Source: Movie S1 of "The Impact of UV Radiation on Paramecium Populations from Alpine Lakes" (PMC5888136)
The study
The authors cultivate Paramecium cf. putrinum from a clear and a glacier-fed turbid alpine lake at 8 and 15 °C, expose the cells to simulated solar radiation, and test DNA damage (comet assay), mortality and swimming behaviour.

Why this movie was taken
It records live ciliates after 6 h under lamps giving ultraviolet radiation plus photosynthetically active (visible) radiation (UVR + PAR). Swimming was recorded before the cells were preserved for counting. A companion movie shows cells given PAR only or kept in the dark. This is a single-panel light microscopy view, apparently transmitted light; no fluorescent marker is described, and the pink-violet tint is not explained as a label. The lake of origin, culture temperature, magnification, scale and frame interval of this clip are not stated. The file has 1053 frames. No clock or scale bar is seen in the first and last frames.

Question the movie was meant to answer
How do the Paramecium cells swim after 6 h of UVR + PAR exposure?

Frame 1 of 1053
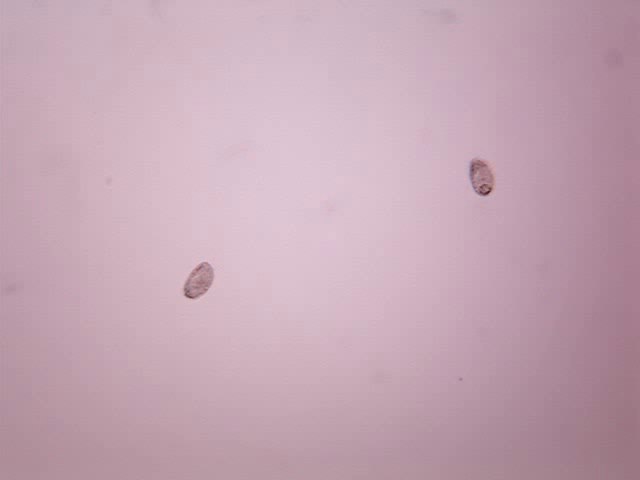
Each of these two Paramecium is a single cell that swims by beating thousands of cilia anchored in a stiff cortex. In well-studied Paramecium species, axonemal dynein drives the cilia in metachronal waves whose oblique stroke pushes the cell forward while turning it about its long axis, giving a helical path. Membrane voltage steers: depolarisation opens ciliary calcium channels and reverses the beat, so the cell backs up, and it swims forward again once calcium is removed. Contractile vacuoles meanwhile expel water that enters by osmosis.

The experiment asks whether this machinery still works after 6 h of UVR + PAR. UV can damage DNA directly and, through reactive oxygen species, membranes and proteins; ciliary proteins, channels or ATP supply could all suffer, so disturbed swimming would not by itself identify the target.

At this moment both cells are still intact: they keep a smooth, ovoid outline and granular cytoplasm, with no obvious blistering or lysis. One holds a round, dark-edged compartment near one end, perhaps a contractile or food vacuole. Intact shape argues against gross rupture but says nothing about hidden damage, and cilia are not resolved, so whether these cells swim normally must be judged from their paths.

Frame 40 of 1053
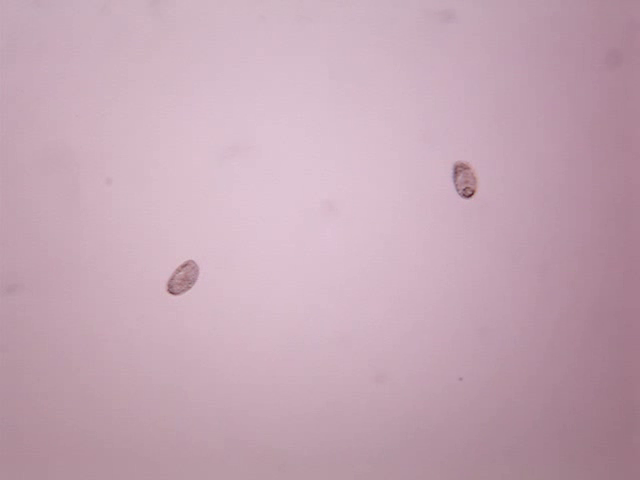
Neither Paramecium is swimming effectively over this interval. Each shifts by less than half a body length, partly broadside to its long axis, whereas coordinated ciliary strokes should drive it end-first along a helix. The two cells also sway in near step, keeping almost the same separation, so water flow or stage movement probably carries them both. The specks that stay put cannot decide between these, since they may lie on the optics.

The cell with the round compartment keeps it at the same end without clearly rolling. Its neighbour swings its axis slightly, which could be weak, uneven ciliary beating or passive turning.

Healthy Paramecium in other work cover several body lengths per second; with no stated frame interval, I cannot give a speed here. Cilia may be stalled or beating without coordination, perhaps from lost ATP or damaged axonemes, or the cells may simply be resting. The compartment shows no clear emptying, so it gives no evidence of contractile vacuole pumping.

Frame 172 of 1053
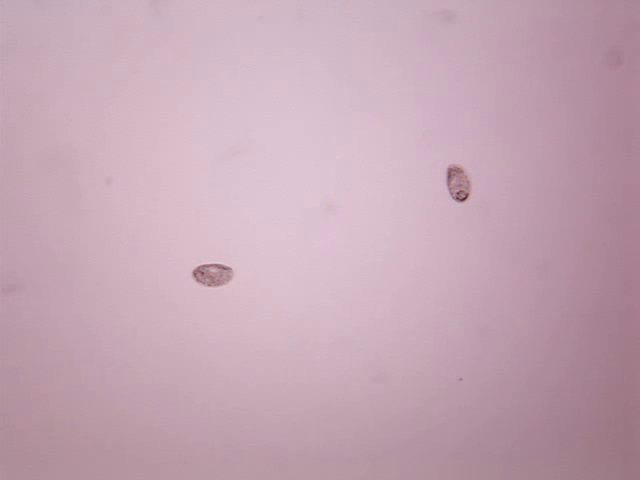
At least one of these Paramecium probably still has beating cilia, and they both push and turn it. The cell without the round compartment swings its long axis by just under 50 degrees, steadily and in one direction. Measured against its neighbour, it gains about 0.8 of a body length, roughly end-first and a little faster as the interval goes on. Advance and turn together make an arc with a radius of about one body length. At this scale viscosity stops coasting, so sustained advance and turning need continuous force. Stronger beating on one side could bend the path, but so could ordinary sliding on glass: in P. caudatum, cilia touching a wall stall and the cell slows more than tenfold (PMC6284593). Local flow remains possible.

Its neighbour barely turns and drifts slightly the opposite way, so the cells draw closer. The shared drift I suggested earlier therefore cannot explain this interval alone.

The neighbour's round compartment persists at the same end without emptying. Both cells keep their ovoid shape, so slow propulsion here occurs without visible collapse of the cortex.

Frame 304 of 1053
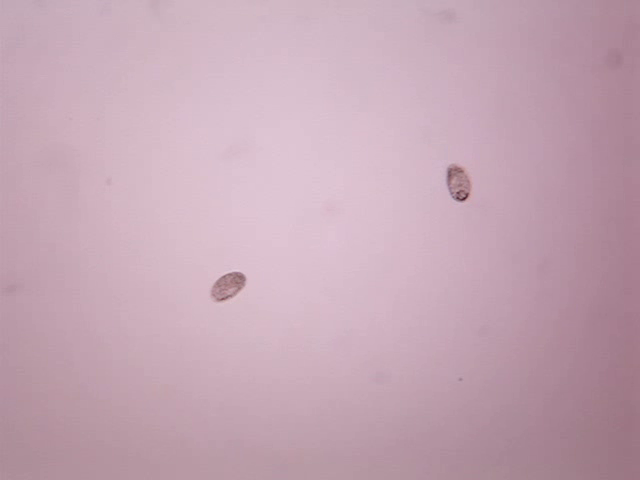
The Paramecium without the round compartment is now almost pivoting on the spot: its cilia probably still generate torque, but little net thrust. Its long axis sweeps about 145 degrees in one direction, while the cell centre moves only about half a body length, mostly before the last third, along a tight arc that roughly follows one leading end. While it turns fastest its outline shortens by about a tenth and then partly recovers, so it probably tilts one end up or down, as a cell pivoting against a surface might. Its neighbour holds position and angle throughout, so stage movement cannot explain the turning and broad flow is unlikely, strengthening the case for active beating.

A pale patch stays on much the same flank, giving no clear sign of the roll that accompanies helical swimming. One side may be beating harder, or part of the ciliary coat may be stalled on the glass. Photodamage to axonemes, ATP supply or calcium control could contribute, but turning is not itself a sign of damage: cells without UVR in the companion clip also circle, only far faster.

The neighbour's compartment still shows no emptying, so it may be a food vacuole or a stalled contractile vacuole; immobility alone does not show death.

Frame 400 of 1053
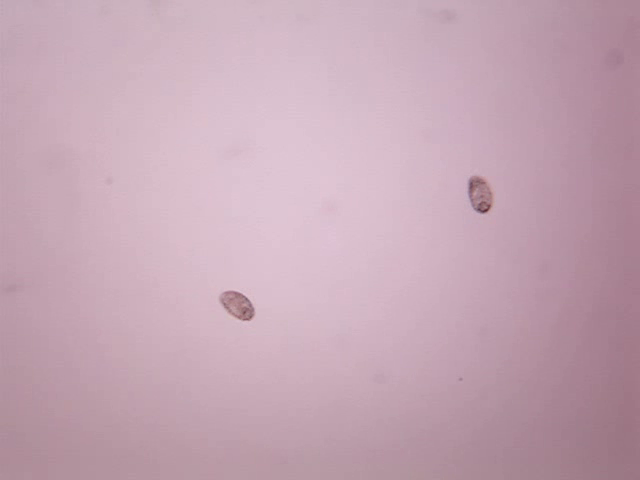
The freely turning Paramecium still probably produces torque with little propulsion. Its long axis swings about 70 degrees in one direction, while it gains only about a third of a body length on its neighbour. The neighbour keeps its angle throughout, so the turning fits ciliary torque better than whole-field movement, though local flow remains possible.

The late displacement is different: from about frame 391 both cells are jerked back and forth together, by up to half a body length at a time, and end displaced by about that much, obliquely to the neighbour's axis. Such reversals in unison are probably stage or fluid motion, not bursts of swimming, and the carrying suggested early on evidently recurs.

A round, dark-edged compartment becomes visible near one end of the turning cell too, so its absence no longer tells the cells apart. It could be a filling contractile vacuole, but a slight roll or focus change could also reveal it. The neighbour's compartment looks less sharply ringed at the end, probably because the jolts blur it, and does not empty, so neither cell yet shows a pumping cycle.

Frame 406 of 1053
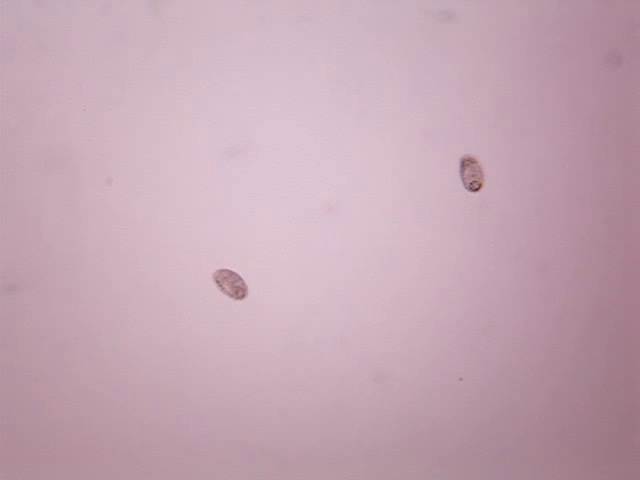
Both Paramecium are being carried rather than swimming during this short interval. They shift together by about half a body length, in nearly the same direction and with almost constant separation, while neither noticeably changes its angle. The motion runs roughly end-first for the neighbour but obliquely across the turning cell's axis. Independent ciliary propulsion would hardly match that, so stage or fluid movement probably explains most of it, continuing the shared displacement noted last time. The neighbour's end-first shift is therefore not evidence that its thrust has recovered, and the turning cell's pause is too brief to show that its cilia stopped.

The neighbour's round compartment again shows a crisp rim around a paler centre. Its earlier blurring was therefore more likely a slight roll or focus change than the start of emptying. The turning cell's compartment also remains visible, though fainter. Neither cell shows a discharge, and both keep their ovoid cortex intact.

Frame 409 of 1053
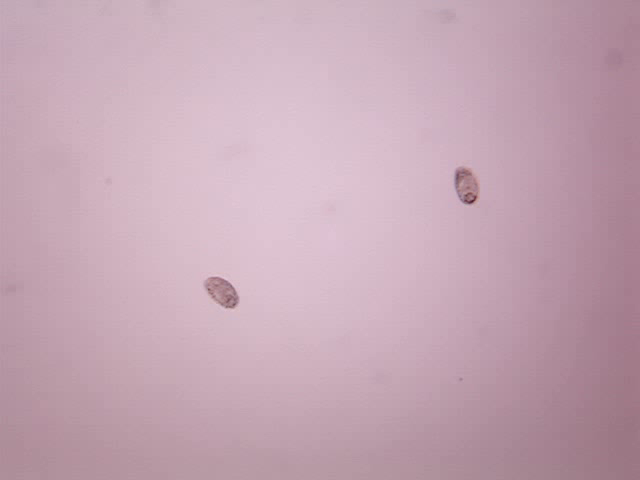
Both Paramecium are still mostly being carried. They move together by about a quarter of a body length, then reverse together by nearly half a body length within one frame step, broadside or oblique to the turning cell's axis, and neither changes its angle. Two independent cells would hardly reverse in unison through a calcium-triggered avoiding reaction, and the ciliary beat would mainly drive each along its own axis. A jolt to the stage or the fluid is far more likely, so this says nothing about voltage-controlled ciliary reversal.

Measured against its neighbour, the turning cell does gain about one-seventh of a body length, roughly end-first with the compartment end trailing. That could be weak ciliary thrust, but uneven flow could produce so small a difference.

The round compartments keep their places. The turning cell's rim is faint, which the jolt or focus could explain, so this is not evidence of discharge.

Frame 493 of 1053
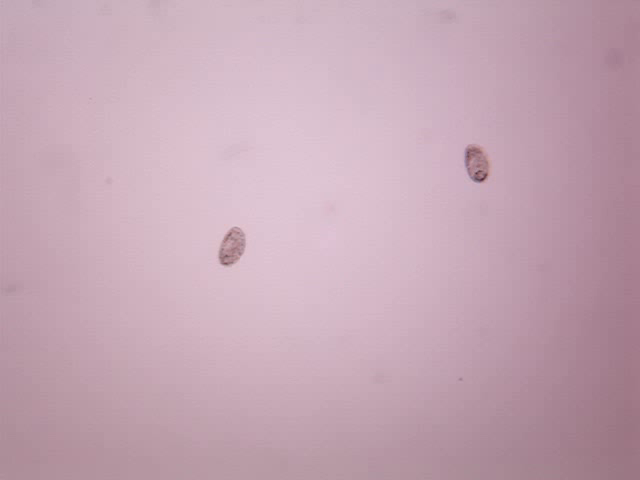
The turning Paramecium again combines torque with weak forward thrust, so its cilia are probably still beating and not merely spinning it in place. Measured against its neighbour, it gains a little over half a body length, end-first with the compartment end trailing, while its axis swings about 70 degrees. The neighbour keeps its angle throughout. This makes weak ciliary thrust more likely for the small gain noted last time, though local flow could still contribute.

Both the advance and the turn happen mostly in the first two thirds, then fade together. A shared drop in beat frequency, perhaps from limited ATP or altered calcium control, would reduce both at once; so could surface contact, and a normal pause is equally possible. The frames show no backing up that would suggest an avoiding reaction.

At the end, both cells jump together by about half a body length, which is carrying again. The turning cell's compartment is no longer distinct, but its rotation or focus could hide it, so this is not evidence of discharge.

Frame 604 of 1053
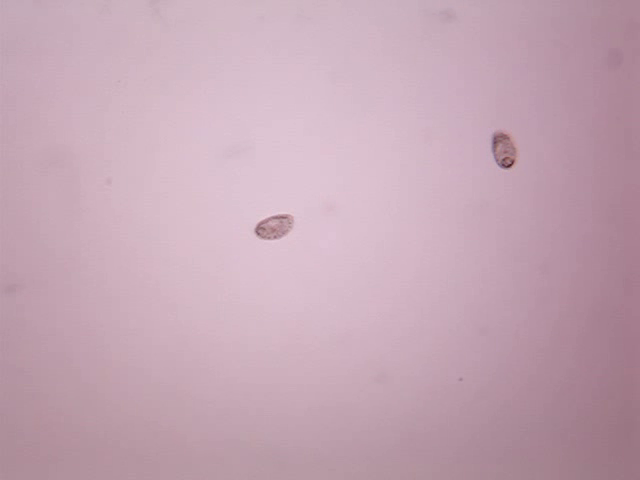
The turning Paramecium keeps up torque with weak forward thrust, so the fading at the end of the last interval was a pause rather than lasting ciliary arrest. Its axis swings about 50 degrees overall, but not steadily: it turns some 35 degrees by about frame 549, swings back by about 8 degrees over the next 16 frames, then resumes its usual direction. Measured against its neighbour, it gains about 0.4 of a body length gradually, nearly end-first, with no backing up. Because the slow advance continues while the turn briefly reverses, the bias between its sides probably varies, through changing beat strength or stroke angle. Fluctuating calcium or ATP could do this, as could surface contact; the back-swing could also be local flow, although the neighbour does not turn with it.

The neighbour holds its angle, so it still shows no ciliary propulsion of its own. The late shift of both cells by about one body length, sideways to the neighbour, is carrying again.

The turning cell's compartment is faintly visible again at its trailing end, which supports rotation or focus, not discharge, as the reason it disappeared. Both cells stay intact.

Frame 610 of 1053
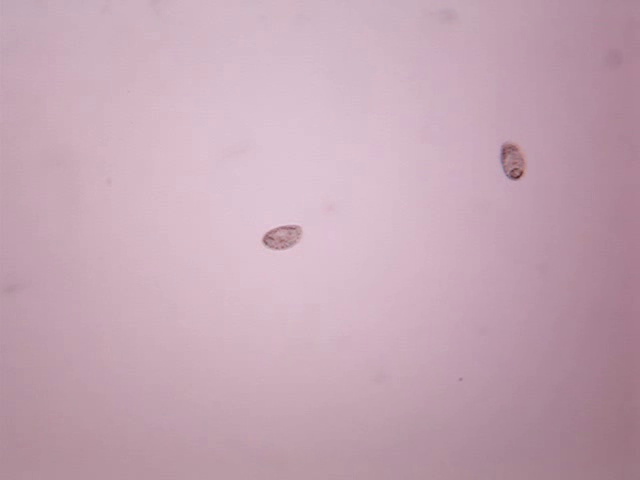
Both Paramecium are being carried again, with no measurable swimming of their own. They shift together by about a third of a body length, mostly in the first half of the interval, then nearly stop together, keeping the same separation and angles. That motion runs almost broadside to the turning cell and obliquely to its neighbour, whereas coordinated cilia would drive each cell mainly along its own axis. Stage or fluid movement therefore continues the shared shift noted last time.

The turning cell shows neither its slow advance nor its turning here, but both were slow enough that so short an interval cannot distinguish a pause from continued weak beating.

Its faint compartment and pale interior become less distinct, probably through a slight roll or focus change; a discharge cannot be identified from this. The neighbour's compartment stays sharply ringed, so neither cell shows a clear pumping cycle, and both cortices remain intact.

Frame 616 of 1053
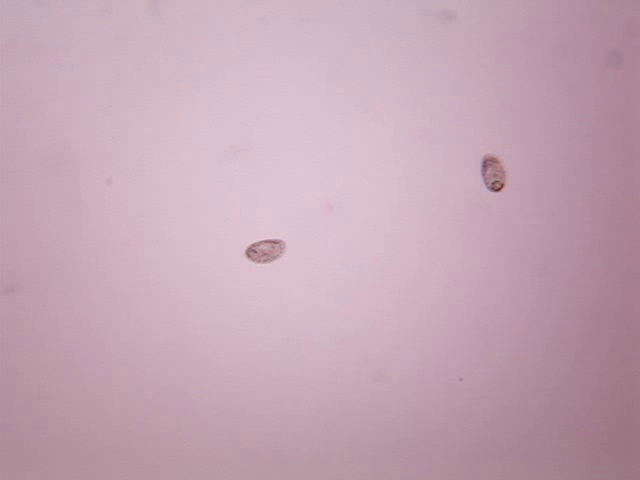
Both Paramecium are still being carried, with no measurable swimming of their own. Over this interval they shift together by about half a body length while their separation stays almost constant. They move in matched stages: first nearly broadside to the turning cell, then a near standstill, then a quick sideways step. That last step happens to run close to the turning cell's long axis and could pass for ciliary thrust, but its neighbour makes the same step almost broadside, which its own cilia would hardly produce. Stage or fluid movement remains the best explanation.

The turning cell's angle changes by a few degrees at most, too little to show that its torque has resumed, and the interval is too short to show that its cilia have stopped. The neighbour still holds its angle and keeps a ringed compartment without clear emptying. Both cortices stay intact, so this passage adds no new evidence of either recovery or further damage.

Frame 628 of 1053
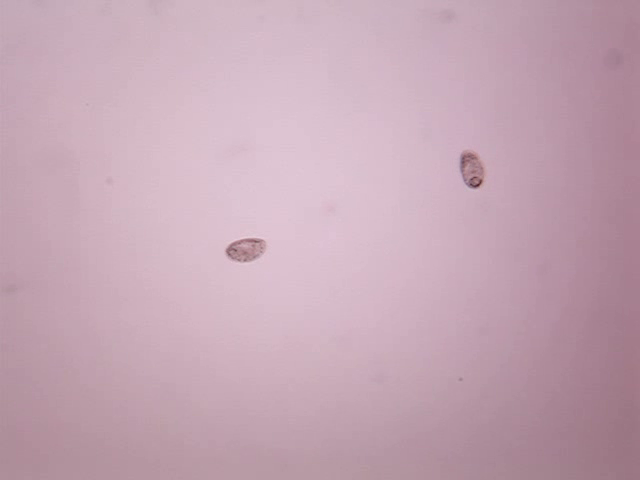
Both Paramecium are still being carried, and the neighbour's own cilia add no measurable propulsion. Over this interval the cells shift together by about half a body length, slowly, then faster, then slowly again. The direction is almost along the turning cell's axis but broadside to its neighbour. A faint particle far from both cells makes nearly the same shift as the neighbour, while other specks stay fixed, presumably on the optics. A particle without cilia moving in step strengthens the case for movement of the slide or of the whole fluid layer.

The turning cell shifts slightly less, by under a tenth of a body length. That residual could be weak ciliary thrust toward the end that led before, but it is close to what I can measure. The cell's angle hardly changes, so its torque has not clearly resumed.

The neighbour's compartment remains ringed, without discharge, and both cortices remain intact.

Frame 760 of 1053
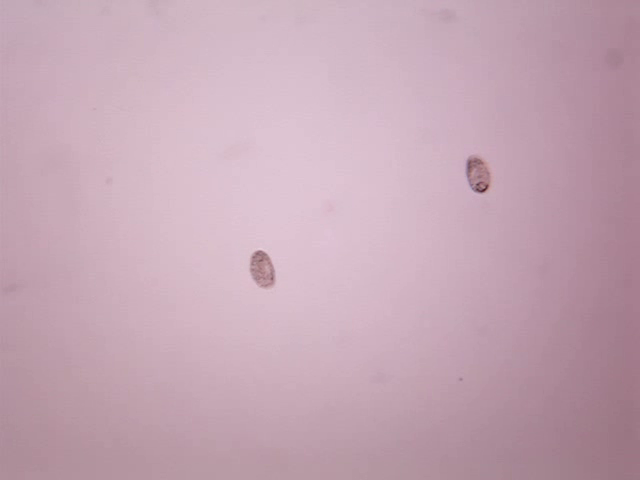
The turning Paramecium has its torque and weak thrust again, so the standstill over the last few short intervals did not mean its cilia had stopped for good. Its axis sweeps about 85 degrees in one direction, fastest near the end, while it gains about 0.4 of a body length on its neighbour. The gain is gradual and roughly end-first, with no backing up. Advancing so little per turn gives an arc with a radius of roughly 0.3 of a body length, tighter than the circles, mostly about one body length in radius, of the cells without UVR in the companion clip. Cilia on one side probably still out-push those on the other, whether through damage or because some are stalled by surface contact.

Between about frames 660 and 700 both cells, and a drifting particle, are shaken back and forth together, by up to nearly a body length. The neighbour otherwise stays put and keeps its angle, so this is carrying, not swimming. Its compartment keeps its ring apart from blur during the shaking, with no emptying. The two cells, exposed alike, thus keep different amounts of motility, while both cortices stay intact.

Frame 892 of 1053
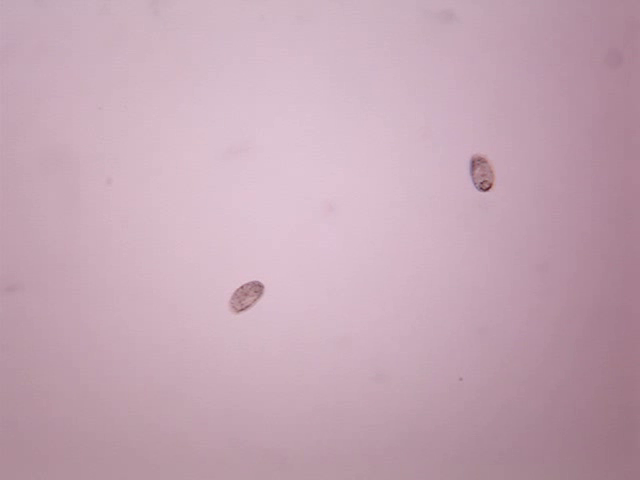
The turning Paramecium swims forward most strongly late in this interval. Its thrust and torque rise together, suggesting that its cilia as a whole beat harder. Measured against its neighbour, it gains about 0.8 of a body length, roughly end-first and without backing up, much the same as between frames 40 and 172. Here, however, nearly two thirds comes in the final third, including its fastest advance so far, about 0.4 of a body length in 30 frames. Its axis swings about 70 degrees in one direction, mostly in the second half. The arc is wider than in the last interval, roughly 0.7 of a body length in radius, so more of the beat drives the cell forward.

Such recovery argues against wholly fixed damage: an uneven set of cilia could explain the bend, but not the changing strength. Calcium or cyclic AMP, which raises beat frequency in other Paramecium (PMC4588038), or ATP supply may be fluctuating. Release from surface contact is also possible.

The neighbour still only shares small back-and-forth carrying. Its compartment remains ringed, without emptying.

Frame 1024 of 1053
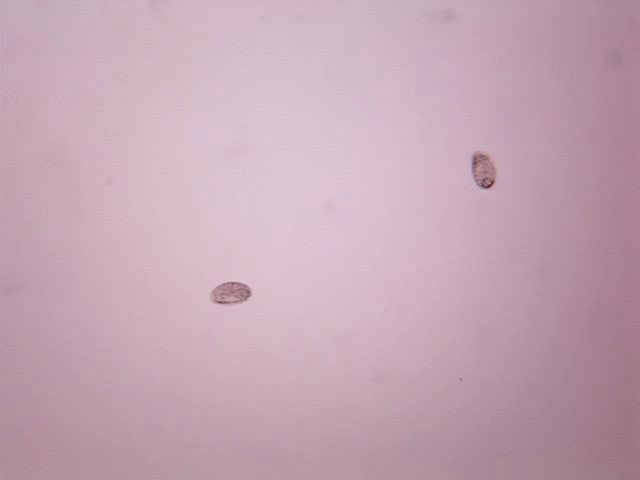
The turning Paramecium could not sustain its recent burst: torque falls away first and thrust weakens, though its cilia probably keep beating. Measured against its neighbour, it gains about 0.4 of a body length, roughly end-first and without backing up, about half the previous gain. Its axis swings a little over 30 degrees, mostly in the first third. Slow advance then continues with little turning, so the path straightens as propulsion weakens. A fixed dead patch of cilia would keep bending the path, so the imbalance probably varies with beat strength or stroke angle. Fluctuating calcium or ATP could cause that; changing surface contact, local flow or normal pausing could too.

The neighbour holds its angle and shows only the small shared shifts of carrying. Its compartment stays ringed, without visible discharge, and both cortices stay intact. Near the clip's end, then, one cell swims weakly and intermittently and the other shows no self-propulsion. The cells without UVR in the companion clip cover more ground in every frame, but the unknown time base and surface contact still limit what can be blamed on UVR.

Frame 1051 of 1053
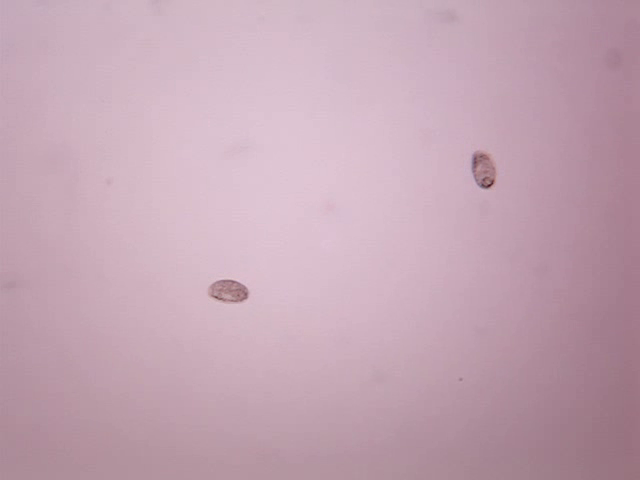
The turning Paramecium has regained torque, so the straighter glide at the end of the last interval was a lull in turning rather than a lasting correction of its stroke. Its long axis swings by about 13 degrees, nearly all after the first third, at an average rate close to that of the whole clip. The cell centre moves less than a tenth of a body length, close to what I can measure, so any thrust is weak. The neighbour keeps both its position and its angle, so stage movement cannot explain the turn, though local flow could.

Turning that fades and returns again fits a variable imbalance in ciliary beating better than a permanently dead patch. Calcium, ATP or surface contact could modulate it, but the movie cannot separate these.

The neighbour still shows no propulsion, and its ringed compartment shows no discharge. The clip thus closes with two intact cells that differ in motility: one turns and swims weakly, while the other shows no clear swimming, which alone does not establish death.

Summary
Paramecium swims by beating thousands of cilia on its cortex. In other species, dynein drives the strokes, ATP powers them, and calcium and cyclic nucleotides set direction and frequency. The balance between cilia around the cell decides whether it advances or turns. After UVR + PAR, two intact cells behaved differently; the frame interval is unknown, so times are frame numbers. One cell barely advanced to frame 40, then gained about 0.8 of a body length on its neighbour along a wide arc by 172. It then swept about 145 degrees by 304, nearly on the spot. Thrust rose again between 409 and 493 and was fastest shortly before 892 (about 0.8 of a body length gained in that interval), then faded by 1024; turning resumed by 1051. Measured against its neighbour, it travelled about 4.3 body lengths but ended only about 0.75 from its start, so turning folded its path back on itself. The neighbour moved almost only when both were carried, notably in frames 391 to 415, 600 to 630 and 660 to 700; a drifting particle moved with it. Neither cell showed lysis or clear avoiding reactions.

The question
The movie answers partly. One cell swims slowly, intermittently and in tight arcs, and the other shows no clear self-propulsion. The companion clip of cells given PAR only or kept dark (one continuous scene, condition not marked) shows what is lost: those cells circle too, with radii mostly near one body length, but cover 0.09 to 0.22 body lengths per frame against about 0.004 here. Allowing for repeated frames in both files, the gap is still at least about tenfold, if their time bases are comparable. Turning is slowed by a similar factor. So circling is not itself a UV effect; the difference is weak advance and turning together. But two cells are a tiny sample, and without scale or frame interval no absolute speed can be given. Cilia are not resolved, so neither beating nor death can be confirmed. Surface contact is a serious alternative: P. caudatum sliding on glass is more than ten times slower than in open water because touching cilia stall (PMC6284593).

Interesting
First, the turning cell sweeps about one and two thirds turns in the same rotational sense, apart from one brief back-swing of about 8 degrees near frame 557, while its thrust varies. Since companion cells also circle steadily, though in the opposite sense as viewed, it may be a slowed version of normal circling, with low beat frequency rather than a new one-sided defect. The opposite sense could come from contact with the opposite surface. Sure of the turning, unsure of the cause; high-speed imaging of cilia on both flanks, at and away from surfaces, would test it.

Second, the neighbour's round compartment never visibly empties. It could be a stalled contractile vacuole, meaning impaired water expulsion, or simply a food vacuole. Sure it persists, unsure of its identity; following it at a known frame rate in media of different osmolarity, with a food-vacuole tracer, would decide.

Third, two similarly exposed cells keep intact outlines but differ in motility, so ciliary drive may fail before the cortex does. This is a guess from two cells; a viability dye, single-cell ATP and calcium imaging, and ATP reactivation of permeabilised cells could separate death, low energy, altered signalling and axoneme damage.

